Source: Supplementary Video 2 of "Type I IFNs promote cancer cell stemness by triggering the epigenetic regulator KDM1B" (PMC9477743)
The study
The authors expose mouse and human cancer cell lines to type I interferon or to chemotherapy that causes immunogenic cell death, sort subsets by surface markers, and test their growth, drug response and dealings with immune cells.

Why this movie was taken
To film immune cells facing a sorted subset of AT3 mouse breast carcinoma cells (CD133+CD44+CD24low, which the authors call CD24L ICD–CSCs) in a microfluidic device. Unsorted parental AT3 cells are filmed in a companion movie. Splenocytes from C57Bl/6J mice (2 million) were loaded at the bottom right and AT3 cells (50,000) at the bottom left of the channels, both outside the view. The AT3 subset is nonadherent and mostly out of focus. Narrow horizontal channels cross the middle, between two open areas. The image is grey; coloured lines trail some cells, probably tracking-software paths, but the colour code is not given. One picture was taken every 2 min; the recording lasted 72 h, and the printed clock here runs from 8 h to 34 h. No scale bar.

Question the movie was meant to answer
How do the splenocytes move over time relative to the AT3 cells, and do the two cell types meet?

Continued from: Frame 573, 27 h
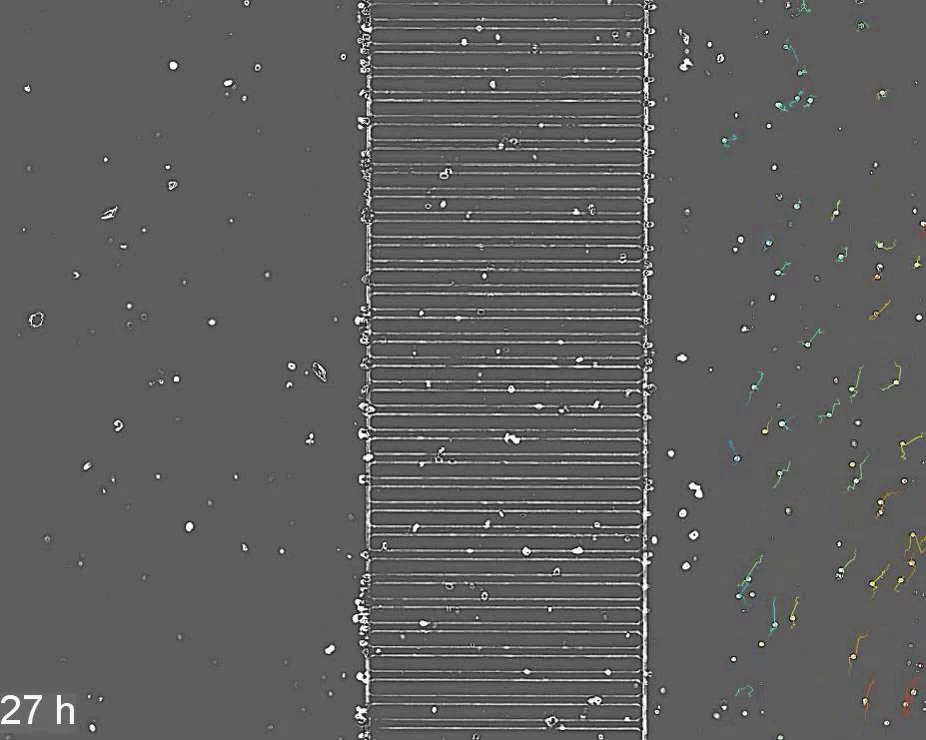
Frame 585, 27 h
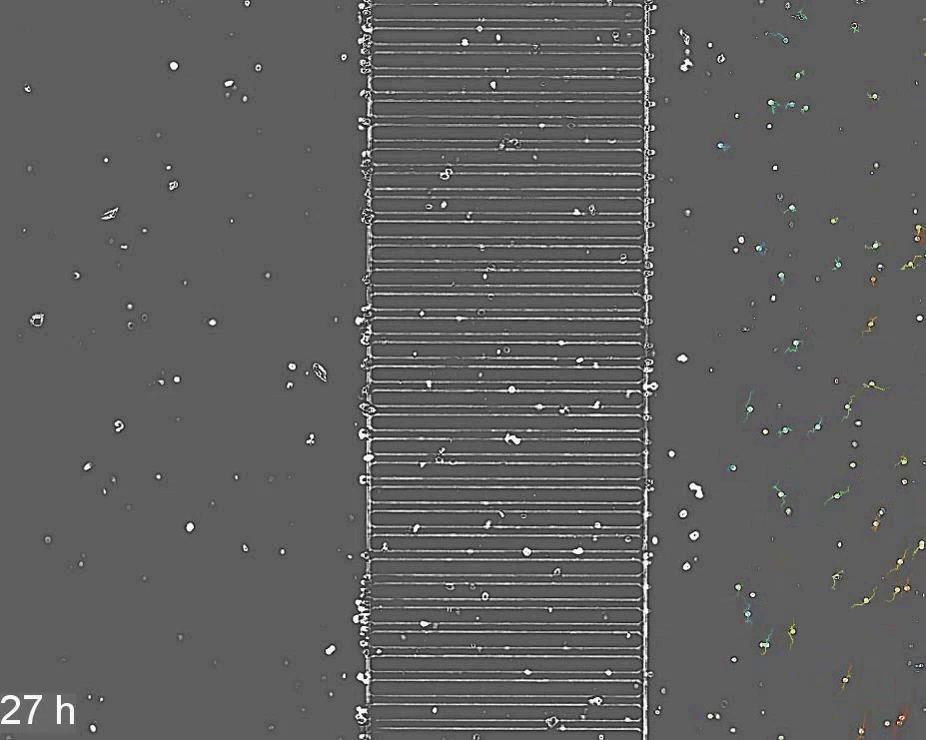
Splenocytes move at their ordinary pace, each wandering irregularly around the common drift toward the loading end. In the outer part of the compartment, one travels almost straight inward while its nearest tracked neighbours go mainly lengthwise. Farther down, two inner splenocytes beside a fixed cell part ways, one moving slightly toward the channels and the other away from them. A smooth flow alone would not easily split such close cells, so individual motion adds to it. This could be crawling, but the jostling of loosely resting cells, or deflection by fixed ones, would also scatter neighbours over so short a time.

Another splenocyte gradually closes on a stationary cell and ends touching it; whether they adhere remains to be seen.

The larger cells nearest the channels mostly stay put. At one splenocyte-side mouth, a body becomes brighter and more prominent, through emergence, rounding or refocusing. The scalloped, probable CD24L ICD–CSC looks more compact again, so its enlargement was not lasting growth. No splenocyte enters or crosses a channel.

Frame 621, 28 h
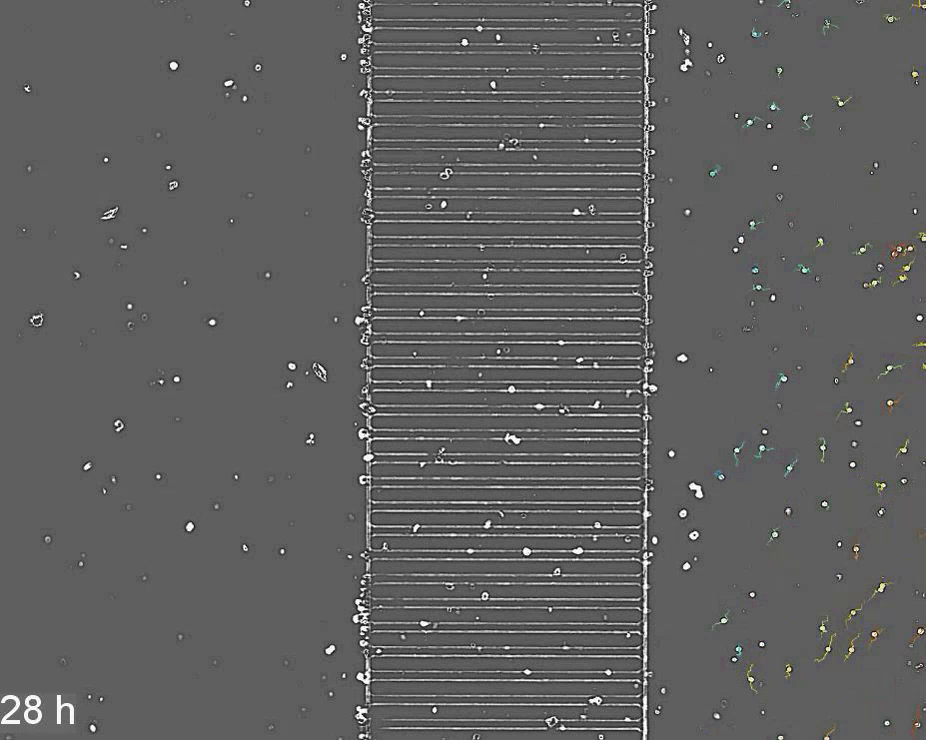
Splenocytes still share a drift toward their loading end, on which each cell's own turns and stops are superimposed. This irregular part is about as large as it was at 8–13 h; it stands out more because the shared drift has slowed to less than half of what it was then. So the winding courses do not show that crawling has newly begun. In a row midway along the compartment, one cell travels inward slightly more than lengthwise, skirting a fixed cell, while a neighbour farther out first heads inward and then turns purely lengthwise. A cell farther down slows and stops for the last half hour or so as another nearby continues.

The splenocyte that ended up touching a stationary cell moves on, so that contact did not hold. A loose group gathers near the outer margin, perhaps through shared routes or weak homotypic contact. Downstream, two splenocytes that came in together travel as a touching pair throughout.

The innermost drifting cells remain about a quarter of the visible width from the mouths. The larger cells nearer the channels, those inside them and the probable CD24L ICD–CSCs show no clear net movement, so there is still no sign of recruitment or crossing.

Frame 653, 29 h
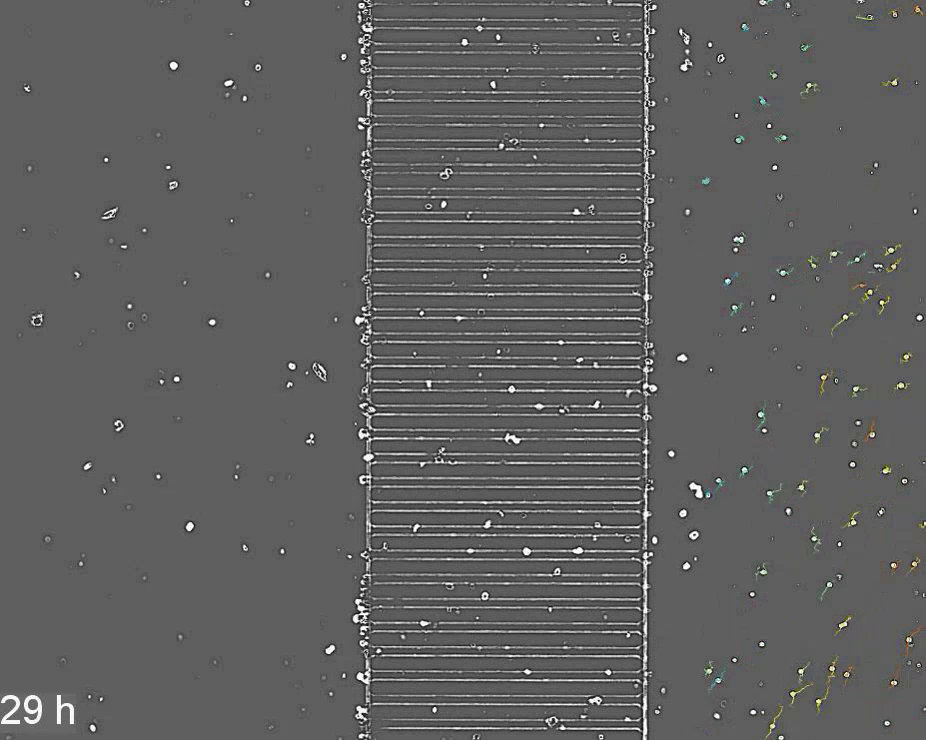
Splenocytes continue to creep inward as they drift toward their loading end, and the innermost are now about a fifth of the visible compartment's width from the channel mouths. The foremost slows as it nears a long-stationary clump of large, bright cells, ending almost touching it. A second splenocyte follows and halves the gap between them. Slower flow near the clump, or stronger adhesion there, would produce such queuing; a local cue is possible. The clump is several times the area of a splenocyte and was there before the splenocytes arrived, so it plausibly consists of CD24L ICD–CSCs, and this may be the start of an immune–tumour encounter; larger leukocytes or dead aggregates cannot be excluded.

Farther out, some cells cover roughly twice the leader's distance, one moving inward about as far as lengthwise. The loose group near the margin strings out, weakening the idea that it was held by homotypic adhesion, while the touching pair downstream stays together. Another downstream splenocyte brushes past a fixed cell without staying, and ends close beside a tracked neighbour.

Channel cells and probable CD24L ICD–CSCs on the left show no net movement, and no splenocyte enters a channel.

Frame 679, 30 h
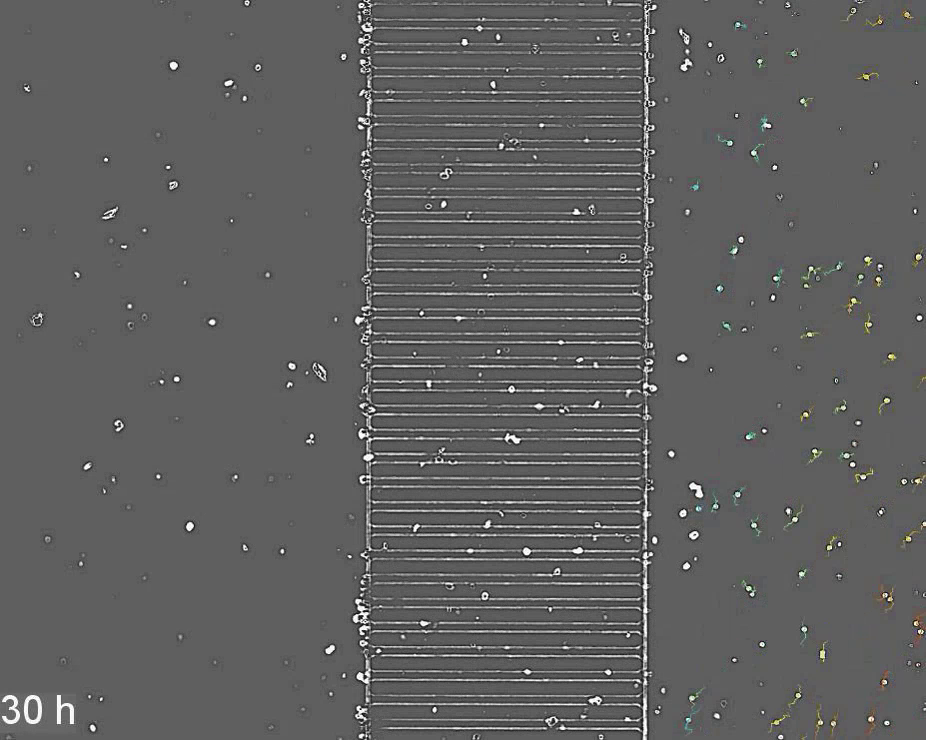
Splenocytes reach probable tumour cells and are held only briefly. The leader stays against the large bright clump, plausibly CD24L ICD–CSCs, for a little over half an hour, then slides past it and onward as its follower steps forward too. So the queuing reflected a transient hold, whether by local drag or weak adhesion, with no visible change in the clump. The leader ends about a sixth of the compartment's width from the mouths, close to the next large cell, and still travels mainly lengthwise.

Elsewhere, a drifting splenocyte slows beside a stationary cell and edges around it, while another reaches a fixed cell and remains touching for roughly the last half hour. Near the outer margin, two tracked cells steadily close until they nearly touch; homotypic adhesion or converging flow could do this, and the older touching pair downstream is still together. Upstream, one cell moves inward about twice as far as lengthwise as a neighbour goes nearly straight.

Channel cells and probable CD24L ICD–CSCs on the left stay put, and no splenocyte enters a channel.

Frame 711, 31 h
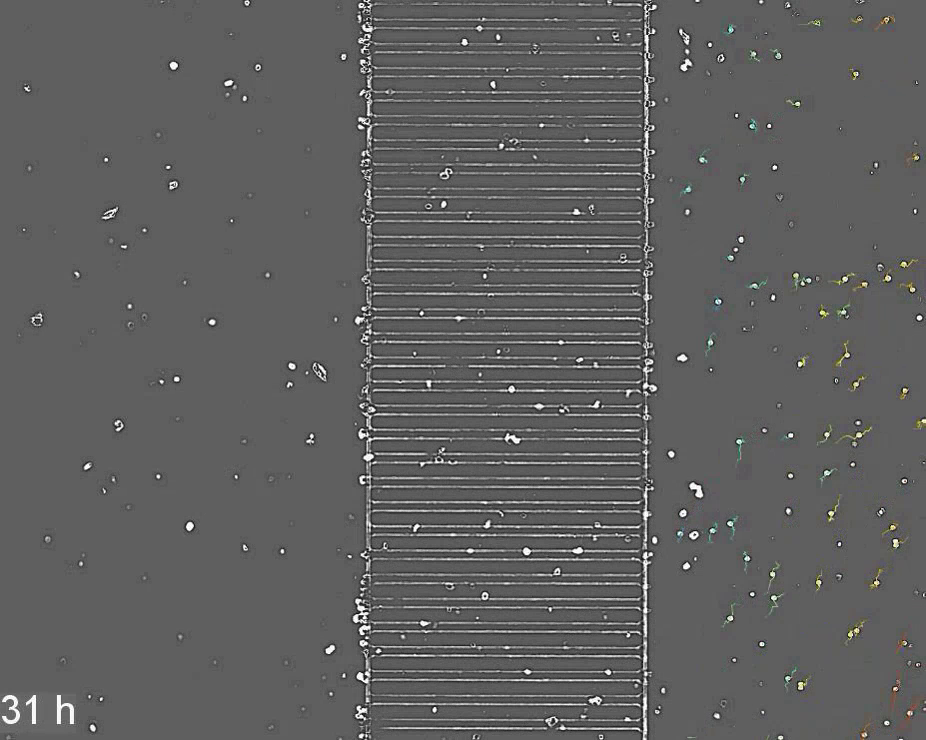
The leading splenocyte passes from one probable tumour cell to the next without staying. It reaches a second large stationary cell, touches it for about 20 minutes while rounding its downstream side, then slips past the channel-facing side of a third and creeps lengthwise again, now about a ninth of the compartment's width from the mouths. Its swing inward takes roughly ten minutes and follows the outline of the large cell, which fits deflection by an obstacle, or crawling around it, better than a sustained turn toward the channels.

Across much of the compartment splenocytes move inward about as much as lengthwise, because the lengthwise drift has weakened; the inward pace is as before. Farther out, touching pairs travel side by side for the whole hour, and one of them has been together since about 27 h. Neighbours merely sharing a flow would have wandered apart by then, so adhesion is likely for that pair. By contrast, a splenocyte held beside a fixed cell for about half the interval moves on.

The larger cells nearest the mouths, channel cells and probable CD24L ICD–CSCs on the left stay put, and no splenocyte enters a channel.

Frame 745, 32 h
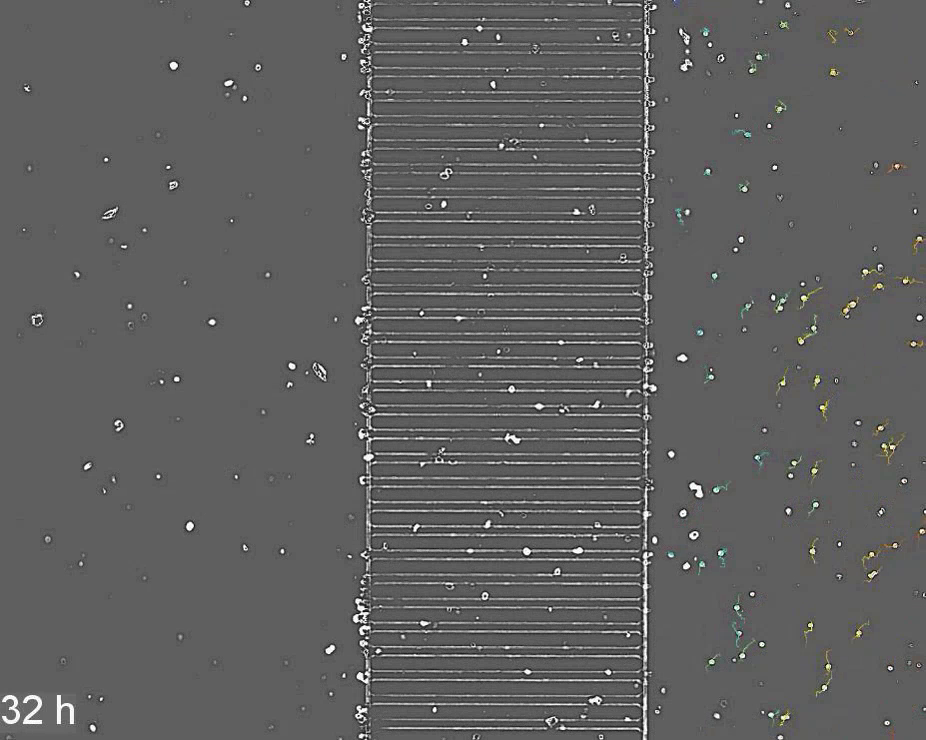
Splenocytes drift further inward, and the leader comes closest yet, about a twelfth of the right compartment's width from the channel mouths. It first advances lengthwise past the large stationary cells, plausible CD24L ICD–CSCs, then steps almost purely inward before pausing. That turn is the kind a weak tumour-side cue could produce, but it is small and isolated: the follower passes the same row of large cells on its outer side, heading mainly lengthwise. Local deflection or undirected wandering therefore remains at least as likely.

Midway along the compartment, a row of splenocytes moves inward as much as or more than lengthwise, whereas those further down stay mostly lengthwise. The inward pace is alike in both regions and only the lengthwise drift differs, which does not single out a pull toward the channels. One upstream splenocyte ends beside a stationary cell, and two outer cells travel nearly touching for most of the interval, consistent with weak homotypic adhesion.

Channel cells and probable CD24L ICD–CSCs on the left stay put, with no visible entry or crossing.

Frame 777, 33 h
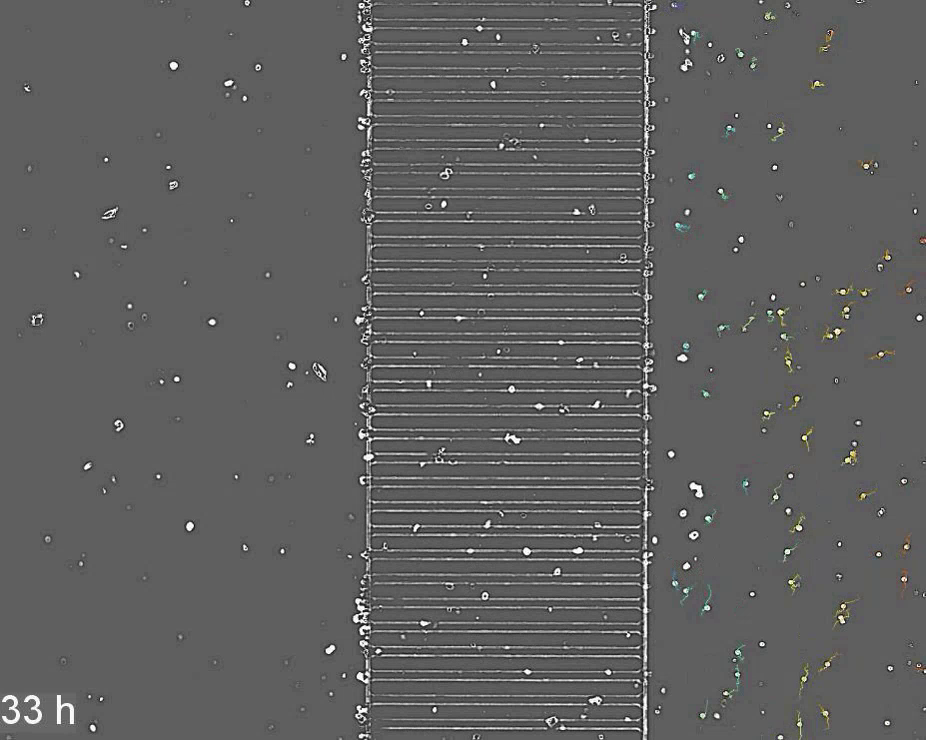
Splenocytes do not follow up last hour's inward step. The leader pauses near the mouths for about half the interval, then resumes lengthwise and slightly outward, ending about a tenth of the right compartment's width away. That weakens the suggestion that its turn was a response to a tumour-side cue. Its nearest follower does lean inward and closes on it, while a third cell beside them goes mainly lengthwise, so adjacent cells still differ, as uneven adhesion or some active crawling would allow.

Splenocytes also pair with one another. Farther out, two neighbours travel side by side for the whole interval and another pair draws together until nearly touching. In a loose trio, one cell leaves and the other two end in contact. This supports weak, exchangeable homotypic adhesion for some cells, though converging flow could contribute and most cells that meet soon part.

Another splenocyte drifts up almost against a large bright stationary cell near the mouths, which was present before the splenocytes and is plausibly a CD24L ICD–CSC. Channel cells and probable CD24L ICD–CSCs on the left stay put, with no visible entry or crossing.

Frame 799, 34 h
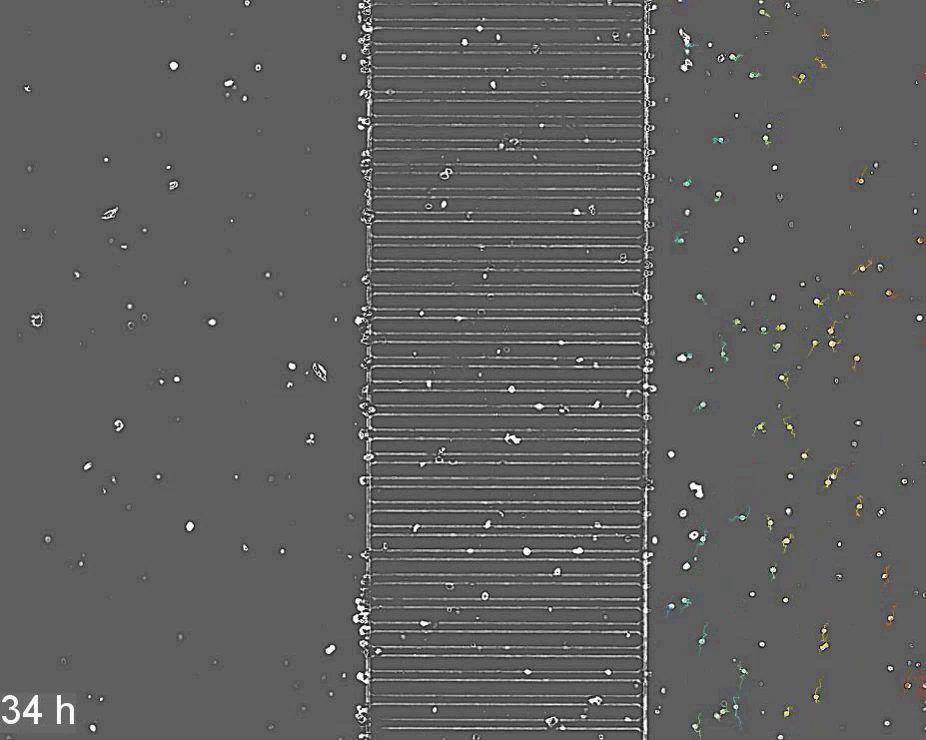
Splenocytes make their clearest contacts yet with probable tumour cells, while the general drift toward their loading end continues. The one that reached a large bright stationary cell near the mouths stays against it for about 40 minutes, shifts around to its outer flank and is still touching, while another slides up against a different large cell farther down. Both large cells were there before the splenocytes and are plausibly CD24L ICD–CSCs, though myeloid or dead cells cannot be excluded. Neither changes visibly, and adhesion cannot be told from mechanical blockage.

Splenocytes also hold one another. Two outer cells move apart slightly and then draw together again as they travel obliquely inward, and the pair left from the earlier trio stays touching along a similar course. Rejoining after separation favours weak homotypic adhesion or mutual attraction, though flow keeping neighbours together could contribute.

The leader moves lengthwise and slightly inward, returning to about a twelfth of the compartment's width from the mouths, and its follower lags behind. Proximity to the channels still triggers no turn into them. Channel cells and most probable CD24L ICD–CSCs on the left stay put, with no visible crossing.

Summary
Splenocytes drift through the right compartment and meet only a few probable CD24L ICD–CSCs there, briefly, without crossing the channels. Larger or out-of-focus cells are already scattered in this compartment when the splenocytes arrive, and the authors' close-up treats them as the tumour subset. Tracked splenocytes rise from about six at 8 h to about 55 at 34 h. They move toward their loading end, several times faster downstream than upstream, and this drift falls to less than half between 11–16 h and 27–34 h. Their inward drift is slow, alike everywhere and roughly steady from about 11 h. The front closest to the channels moves from about three-quarters of the visible compartment's width away at 13 h to a third at 25 h, a sixth at 30 h and less than a tenth at 34 h. From 29 h the leaders touch large stationary cells for about 20–40 minutes each and mostly move on. A shared jump near 27 h is a short break in the recording. Cells in the channels and on the left hardly change position.

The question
The movie answers partly. Splenocytes stay on their own side: none is seen entering or crossing a channel by 34 h. They do meet larger cells, plausibly CD24L ICD–CSCs, in the right compartment, but the contacts whose end is seen last well under an hour and leave the larger cell unchanged; the 11, 14, 30 and 31 h contacts show this. In the companion movie with parental AT3, several hundred splenocytes fill the same area, reach the mouths by 14 h and tracked cells then appear on the tumour side, about a hundred at most. The subset's attraction is therefore weaker or absent, though one device each cannot exclude differences in loading or flow. Unlabelled cells, tumour cells out of focus and the missing hours up to 72 h limit the conclusion.

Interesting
Splenocyte paths become more winding, yet their irregular motion is about as large late as early; only the shared drift fades. The change therefore does not show that crawling begins. A graded flow toward the loading port fits best, and thermal jostling of loose cells could supply the rest; in other work, B lymphocytes crawl at up to 10–20 µm per minute (PMC5895587). Confidence is moderate; inert beads and actin-inhibited splenocytes run alongside would separate flow from motility.

Most splenocytes that touch one another separate as fast as neighbours that do not touch, but one pair stays together for about six hours from 27 h. A minority may therefore adhere through integrins, or be sister cells. Confidence is moderate for the pair, low for the cause; lineage labels and LFA-1 blockade would test it.

Probable CD24L ICD–CSCs on the left number about the same at 8 and 34 h, although many carcinoma lines divide about daily. Slow cycling or quiescence would fit a stem-like state, but death or division out of focus could hide growth. Confidence is low; a cell-cycle reporter with viability dye and three-dimensional imaging, beside parental AT3 cells, would decide.

